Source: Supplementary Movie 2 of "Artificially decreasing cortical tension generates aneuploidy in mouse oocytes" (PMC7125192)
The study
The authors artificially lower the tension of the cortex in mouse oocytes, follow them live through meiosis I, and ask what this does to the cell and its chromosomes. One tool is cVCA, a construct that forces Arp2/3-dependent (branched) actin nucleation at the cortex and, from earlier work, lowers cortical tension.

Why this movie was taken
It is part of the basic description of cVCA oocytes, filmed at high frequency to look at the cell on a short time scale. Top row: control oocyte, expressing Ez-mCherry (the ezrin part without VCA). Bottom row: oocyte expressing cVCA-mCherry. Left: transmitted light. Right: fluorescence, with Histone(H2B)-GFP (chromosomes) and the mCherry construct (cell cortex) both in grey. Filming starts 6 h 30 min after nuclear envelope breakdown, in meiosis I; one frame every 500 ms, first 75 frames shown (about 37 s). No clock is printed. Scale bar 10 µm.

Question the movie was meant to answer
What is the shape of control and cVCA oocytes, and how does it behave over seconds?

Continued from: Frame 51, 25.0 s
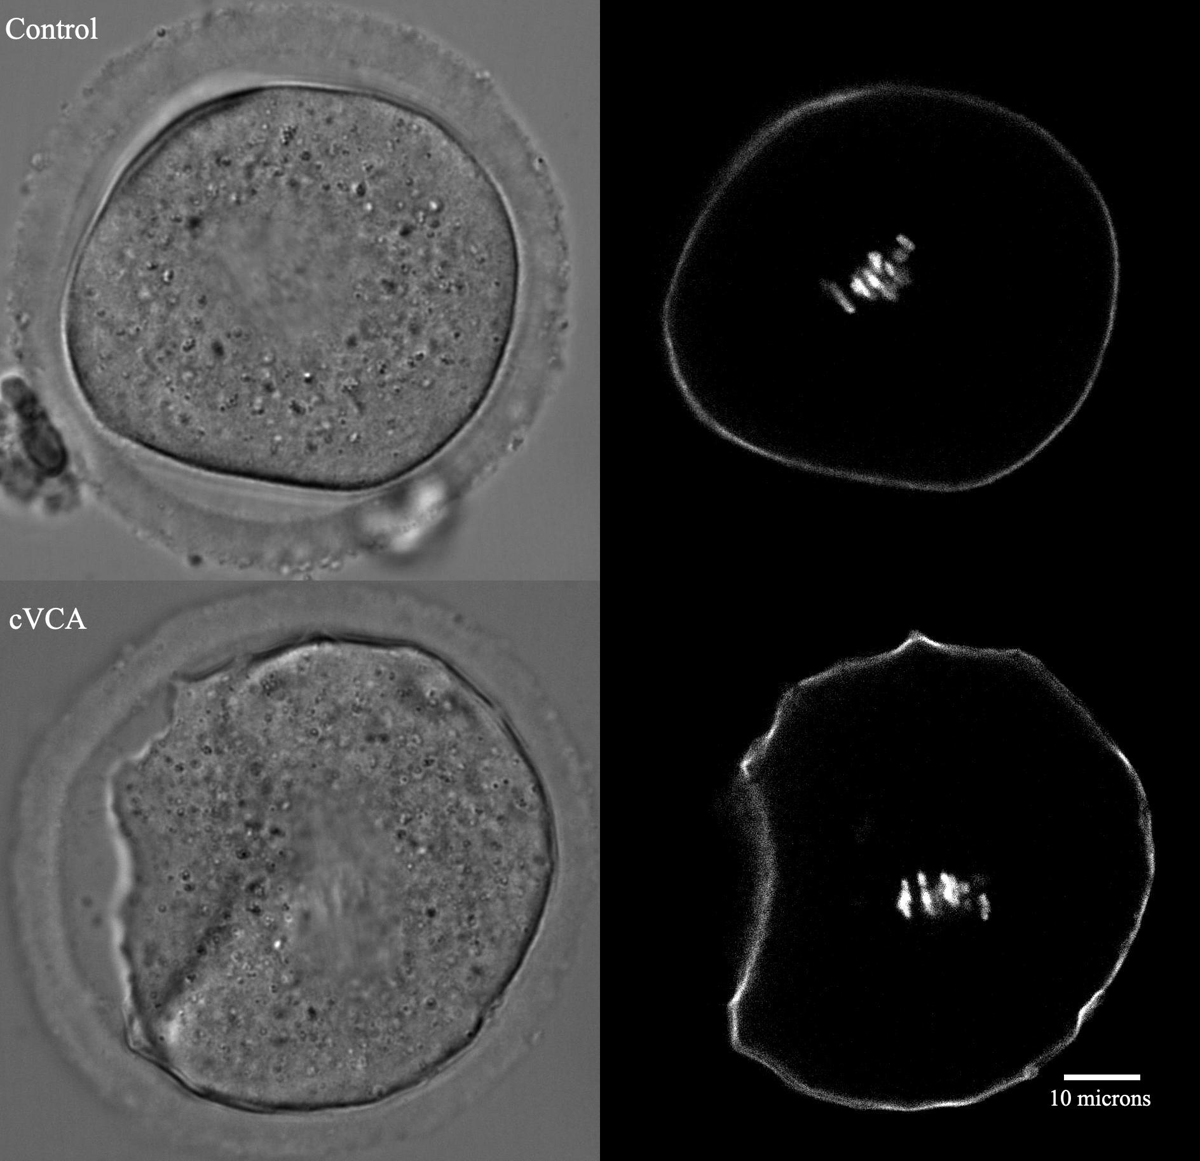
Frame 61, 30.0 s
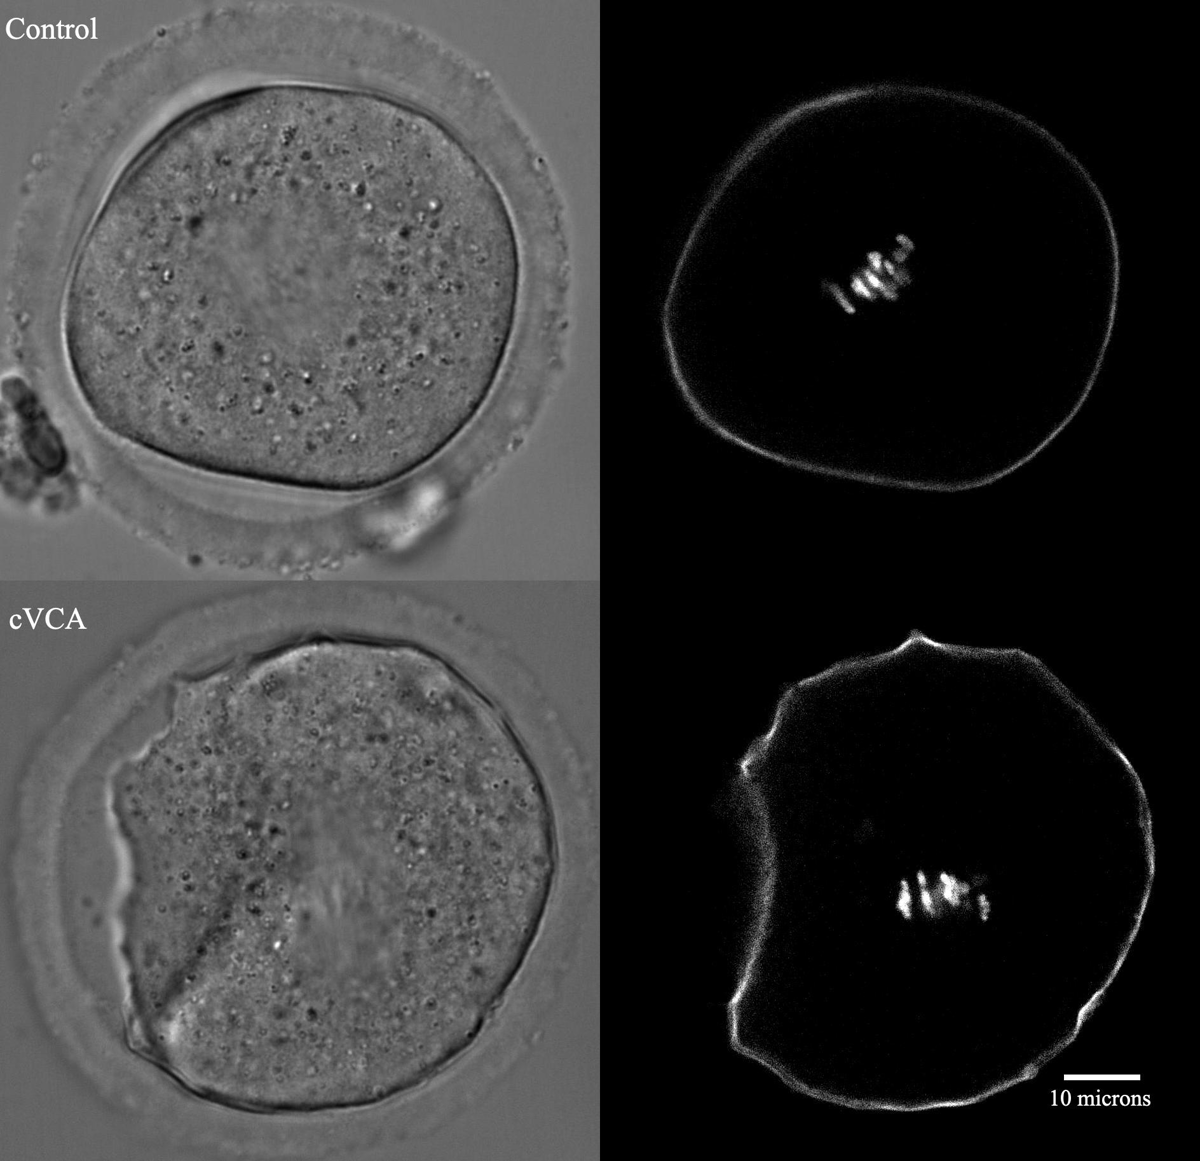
The cVCA cortex has now held its peak, corners and concave flank for thirty seconds, while the control cortex stays smooth. Where its surface stands steep in the section, it has moved less than 0.1 µm, or under about 0.2 µm per minute. The tilted flank has shifted inward at about 0.6 µm per minute and the wall above its upper corner outward at just over 1 µm per minute. These are upper limits for real movement if focus contributes, and reshaping over minutes remains possible.

In other animal cells, cortical actin typically turns over within a few tens of seconds [PMC6080608]. If turnover is similar here, some filaments have probably been replaced without the corners flattening, so the shape need not depend on the same filaments staying in place. Turnover is not measured, however, and cVCA-driven actin could be longer-lived.

Both sets of bivalents keep their arrangement, with no anaphase. The paired rings beside the cVCA plate have faded further in the same place. Weak H2B-GFP signal at the plate's edge fades about as strongly, and the cVCA cortex much less, so bleaching, defocus or both could explain it.

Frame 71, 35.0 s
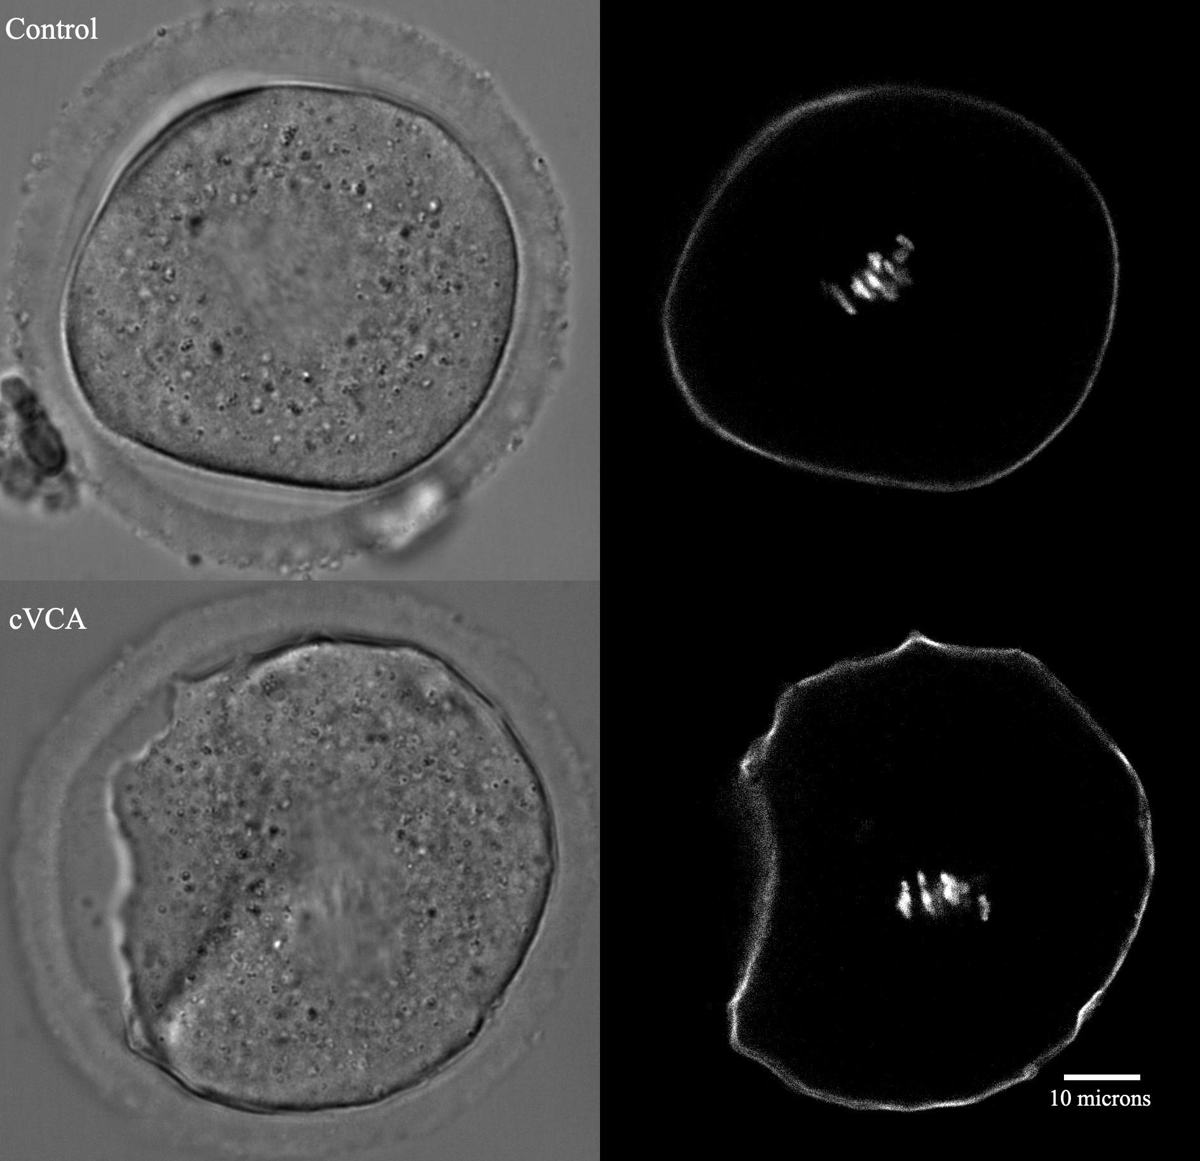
Neither oocyte visibly changes its overall shape, so over thirty-five seconds the two cells differ mainly in their standing shape. The cVCA cortex keeps its peak, corners and concave flank. The control cortex also keeps its milder departures from a circle, including the flattened side along its own perivitelline gap. Tilted cortex shifts slowly inward in both sections, by about 0.4 µm on the cVCA flank and 0.2 µm on a sloping control side, while both transmitted-light edges stay within about 0.1 µm. Small focus changes fit this best.

Because the control does not round up either, stillness alone is not evidence of low tension or of a special property of cVCA actin. Control oocytes at this stage have probably already softened through their own branched actin layer, so slow rounding may be common to both. What sets the cVCA oocyte apart is its sharp corners and inward curvature, which fit a slacker surface, but how they formed was not filmed.

Granules still jiggle in both cells, and both sets of bivalents keep their arrangement without anaphase. The paired rings beside the cVCA plate remain in place, at about a third of their starting signal, and unidentified.

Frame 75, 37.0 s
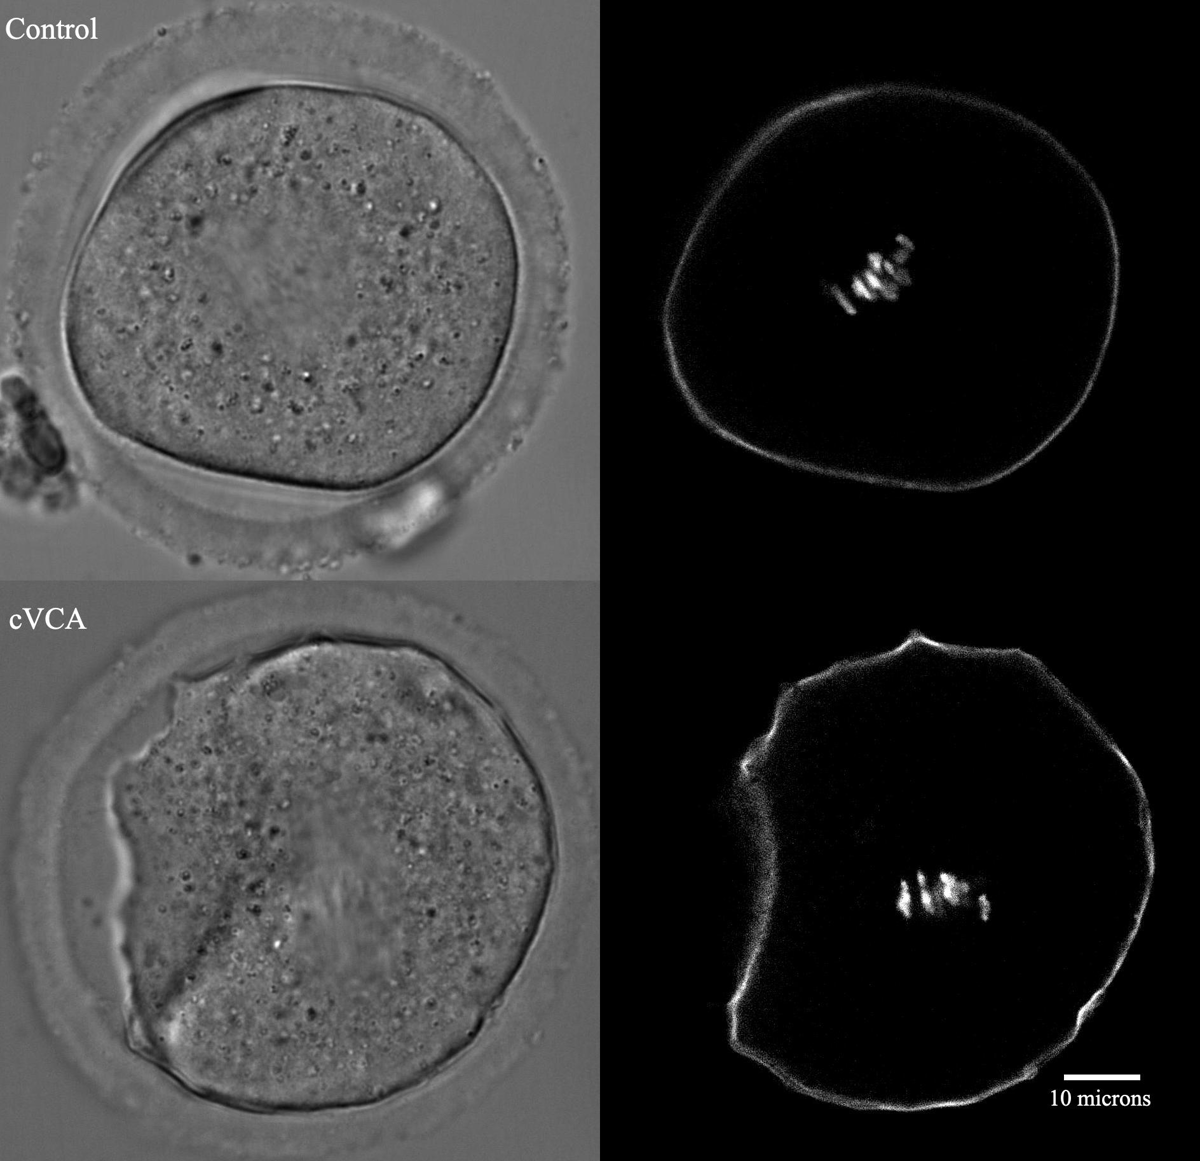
Neither oocyte visibly changes shape in these last two seconds, so the cVCA deformation holds through the whole 37 s. Its peak, corners and concave flank persist, its transmitted-light edge has moved by no more than about 0.1 µm, and only tilted, diffuse cortex has shifted in the section, by about 0.4–0.7 µm. The control cortex keeps its smooth curve, and both sets of bivalents remain in place before anaphase.

The cVCA deformation probably extends well beyond this optical section. In transmitted light, a dark band runs from the lower corner of the flank into the cell, where no cVCA-labelled cortex lies in focus, as expected if a crease crosses the surface above or below. The band does not move either.

On this timescale, then, forced branched nucleation goes with an irregular but nearly static surface, without blebbing or travelling ripples. A slack cortex that is slow to recover its shape fits best, but with one cell per condition and no tension measurement, the movie cannot show how the folds formed or whether they change over minutes.

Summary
The actomyosin cortex of an oocyte sets its surface tension, which pulls the surface toward a smooth curve. In earlier work, Arp2/3-branched actin removes myosin-II from the cortex and softens it during meiosis I, and cVCA forces such nucleation [PMC4725770]. From 0 to 37 s, the control oocyte keeps a smooth, nearly convex outline with one flattened side. The cVCA oocyte keeps a peak, corners, ripples and a broad concave flank. In transmitted light neither edge moves by more than about 0.1 µm, while granules jiggle in both. Bivalents stay gathered, without anaphase.

Small, slow changes occur only in parts of the section. The labelled concave flank shifts inward by about 0.4 µm, the wall above its upper corner shifts outward by about 0.7 µm, and a shoulder near the peak sharpens. These surfaces are tilted, steep cortex stays still, and a sloping control side also shifts by about 0.2 µm. A small cortical ring blurs from about 20 s but persists. Faint structures beside the cVCA plate fade steadily in place, and parts of bivalents in both plates dim more than their neighbours. Slight focal drift or small movements in depth, with bleaching, could explain all these. A slack cortex that recovers slowly fits the standing shape best, but tension was not measured.

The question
The control oocyte is smooth and close to round, whereas the cVCA oocyte is irregular, with pointed corners and an inward-curving flank. Both hold their overall shape over 37 s, with no excursion in between: the area of each outline remains 99.5% (control) and 97% (cVCA) of that of its convex hull. The cVCA surface shows no large-scale fluttering and no growing blebs. The movie answers the question clearly for these two cells on this timescale. It cannot say how typical they are, how the cVCA deformation arose, whether it changes over minutes, or whether low tension causes it.

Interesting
First, the cVCA deformation is strongly one-sided: labelled cortex along most of the concave flank lies 4–6 µm inside the transmitted-light edge, and a dark band crosses part of the cell. The oocyte probably has a sloping dent or crease, perhaps where the cortex buckled or was pulled inward. I am fairly confident of the slope, not the cause. Z-stacks from before deformation, myosin-II imaging and zona removal would test it.

Second, the cVCA-associated cortical ring, just under 2 µm wide, loses the clear outline of its cell-facing side yet keeps its place, size and most of its signal. It could be a vesicle or a small protrusion, with a focus change blurring it; it neither grows nor visibly retracts as a bleb would. Confidence is low. Fast z-stacks with a membrane dye would distinguish these.

Third, two touching hollow rings, each just under 2 µm wide, and a weaker separate spot lie among granules beside the cVCA spindle zone. The pair falls to about a third of its starting signal but is still present at the end. Its shape suggests vesicles rather than bivalents, and it fades about as strongly as weak chromatin signal and much more than the cVCA cortex. Confidence is low, because both markers share one display. Separate channels, full-depth stacks and kinetochore labelling would identify it.

